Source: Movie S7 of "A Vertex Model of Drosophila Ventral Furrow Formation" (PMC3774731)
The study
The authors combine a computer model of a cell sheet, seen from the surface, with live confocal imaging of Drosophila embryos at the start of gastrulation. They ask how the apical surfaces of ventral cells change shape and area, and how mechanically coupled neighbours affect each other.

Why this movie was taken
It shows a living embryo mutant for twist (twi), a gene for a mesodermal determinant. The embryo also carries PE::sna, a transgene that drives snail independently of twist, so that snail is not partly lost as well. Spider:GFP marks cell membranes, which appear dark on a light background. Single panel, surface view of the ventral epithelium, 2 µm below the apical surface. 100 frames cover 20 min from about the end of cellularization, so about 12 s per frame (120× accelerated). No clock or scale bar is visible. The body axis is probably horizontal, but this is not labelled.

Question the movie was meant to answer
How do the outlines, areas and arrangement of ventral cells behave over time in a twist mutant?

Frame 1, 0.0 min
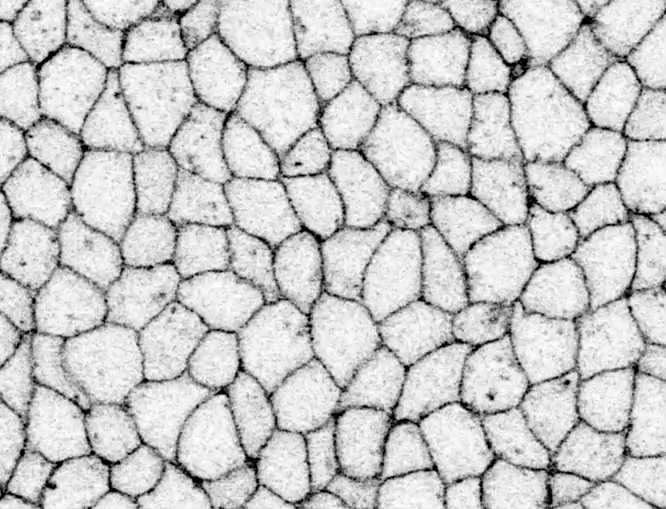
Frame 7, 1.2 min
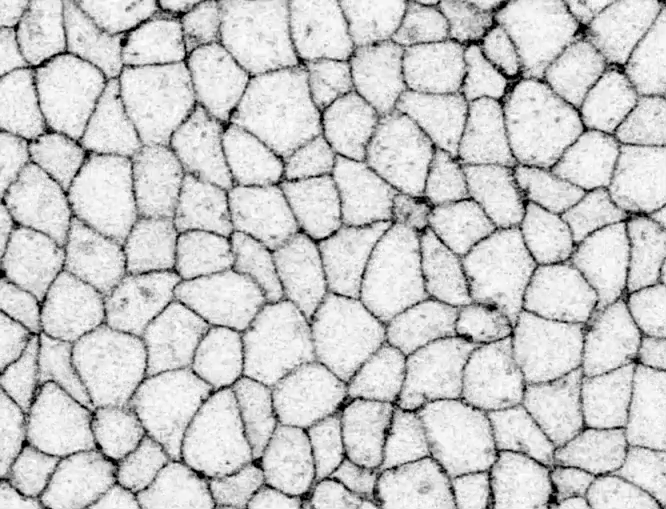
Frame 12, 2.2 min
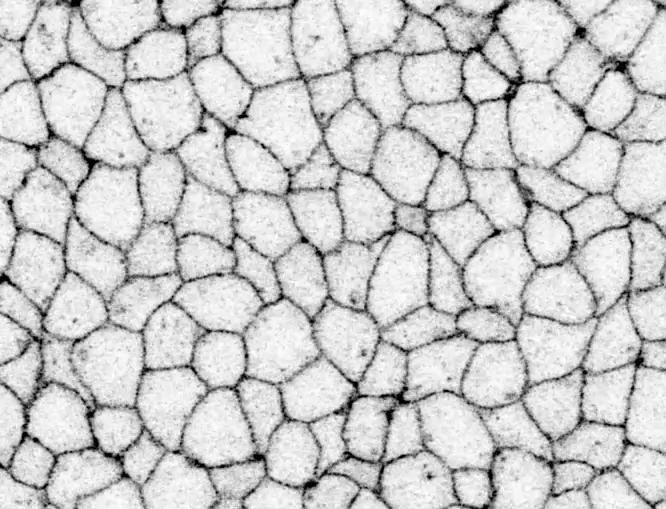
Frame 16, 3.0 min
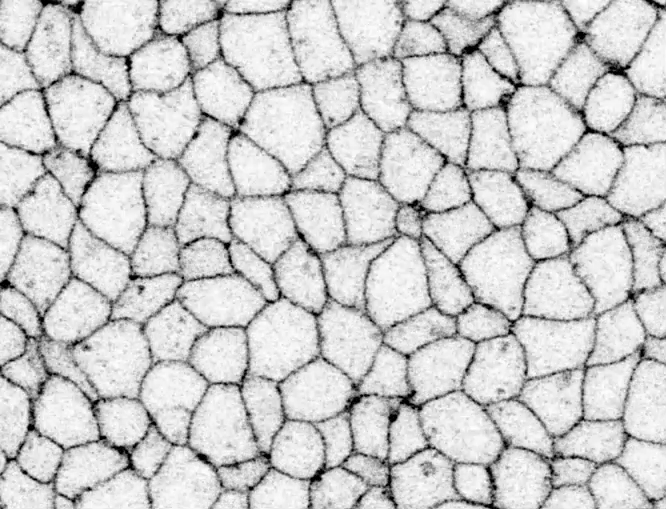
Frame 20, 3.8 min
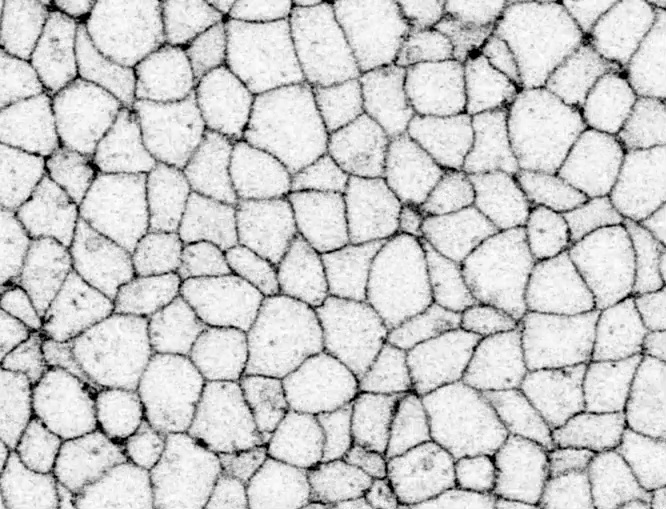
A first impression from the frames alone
Apical area losses are mostly kept without Twist. Twist-dependent signalling is thought to hold area gained by each contraction, so a twist mutant carrying PE::sna should show cells that shrink and relax. The tracking in the notes shows the reverse: 36 of 53 cells lose at least 30% at some point and none regains more than half of that loss. Shapes reverse often (rounding, tapering, crumpling and smoothing), while area rarely does. Possible causes are a Snail-dependent or Twist-independent holding mechanism supplied by the transgene, or a passive ratchet in which narrowing of the whole tissue leaves no room to re-expand. The 12 s sampling and the choice of well-outlined cells could hide short unratcheted pulses.

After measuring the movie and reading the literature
Twist-mutant cells mostly keep their shrinkage
In one fly embryo lacking Twist, 62 of 68 belly cells that shrank by 30% or more at the surface failed to regain half of it, but steady net shrinkage alone predicts this and the source paper already reports that such reversals are rare.

Twist is widely said to hold the area gained by each contraction of a ventral cell, and later papers state that in twist mutants constrictions relax. The first reader saw the opposite here. I segmented and tracked the sheet.

The core observation holds in this one embryo. Of 92 usable cells, 68 lost at least 30% of their apical area, and 62 of those 68 did not regain half. The stronger wording, that none did, is wrong: cell 44 shrank by 56% and re-opened by 54% of that, visible in raw frames. The test is also lenient, because 36 of 68 were at their smallest in the final minute. Among 13 cells with at least 5 min left, 7 recovered more than a quarter. Single contractions reversed by more than half in 33 of 343 cases. Frame errors and drift do not explain the losses, although one optical plane leaves some depth contribution open.

Retention does not show a holding mechanism. The authors' vertex model has no ratchet, yet 0 of 90 and 0 of 81 losers regain half. Shuffling the order of each cell's area changes leaves a median of 0 of 58, and the 9.6% of contractions that reverse is what block shuffling predicts, 8.9-14.1%. Any cell with steady net shrinkage passes. The simplest account is slow, patchy contraction in a crowded sheet with little recoil. That residual, Snail-dependent myosin powers it is the paper's inference; this movie shows membranes only, and myosin imaging, twi alone or laser isolation could not be tested here.

Wild type behaves alike: 0 of 89 losers regain half. Pooled, reversals looked commoner in the mutant (33/343 against 6/195), but the difference vanished between cells matched for net shrinkage (p=0.38-1.0 at that setting). The matched wild-type groups are small. Equal-length windows also removed the apparent mutant-only re-expansions. So I withdraw a mild stabilization defect as a finding.

The source paper already makes the point from this movie. It says area does not markedly oscillate in twi mutants and that dilations are rare and also occur in wild type, plots three cells, blames amorphic mutant versus hypomorphic RNAi, and argues a ratchet need not be postulated (Figs 4, 6 and S1). Xie and Martin later reported enriched unratcheted pulses in twi-RNAi with myosin imaging, so the disagreement stands between papers and is not settled here. What is added is a count over all trackable cells and the warning that this retention score cannot reveal a ratchet.

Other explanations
1. Active Snail-dependent, Twist-independent hold. For: losses kept, Snail supplied by the transgene. Against: no-ratchet models and shuffles give the same or stronger retention. Deciding test (twi alone, sna twi, myosin) cannot be run here. About 10%, not excluded.
2. Passive ratchet from tissue narrowing. For: tracked central area halves; median loss 0.58-0.67 in lower and central bands against 0.32 at the top. Against: losers in the top band retain as well (median regain 0.02, n=11). Isolation by laser cannot be run. About 10% as sole cause; likely a contributor.
3. Pulses too short or weak to see. 12 s frames and a 3-frame mean could hide them; net retention would be unchanged. Not excluded.
4. Plane shift or segmentation error. Against: cells stay small by eye, and darkening is no stronger than in wild type. About 5%.
5. Amorphic twi with PE::sna differs from hypomorphic twi-RNAi: the authors' account of the conflict with earlier data; untested here.
6. A mild stabilization defect (excess reversals over wild type): raw counts favour it (33/343 vs 6/195), but it disappears when cells are matched for net shrinkage. About 5%.

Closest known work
Nearest: PMC3774731 (source, opened): same embryo, same observation, same challenge to a Twist ratchet, same Snail and passive explanations. Left as new: only the count over 92 cells and the demonstration that net drift alone predicts it.
PMC4445457 (Xie & Martin 2015, opened): twi-RNAi pulses enriched in the unratcheted class, reversed transitions; RNAi, myosin-defined pulses, 5 embryos. My drift-matched counts neither reproduce nor refute that, lacking myosin.
PMC7403717 (opened): states twist mutants cycle through constriction and relaxation without holding. This one movie differs.
PMC7054018 (review, opened): in twist mutants constrictions are 'predominantly reversed'.
PMC5264015 (opened): sna-dependent unstable pulsations, then twi-dependent stable constriction; different manipulations.
PMC7043108 (review, opened): general pulse and ratchet review; the passages returned do not bear on this case.
Martin et al. 2009, origin of the Twist ratchet claim, was not obtainable.

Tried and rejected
- Excess reversals in twi over wild type: pooled 33/343 vs 6/195, p=0.005, significant in four of five settings, p=0.18 in the strictest. Rejected after drift matching.
- Late re-expansion as a mutant-only trait: rejected; in 44-frame windows, the length of the wild-type record used, twi also shows 0 regaining half.
- Regain from peak to trough as a test of ratcheting: rejected; no-ratchet models and shuffles pass it.
- Area-rate autocorrelation: about -0.04 at lags of 36-60 s in twi; too close to detrending bias to interpret.
- Contraction against expansion reversal (9.6% vs 53% in twi): wild type shows the same asymmetry (3.1% vs 45%) and drift favours it.
- Symmetric keeping of gains: 3 of 23 gainers lose half their gain, but most are censored at the end.
- Interior darkening as a plane-shift test: in both genotypes, not diagnostic.

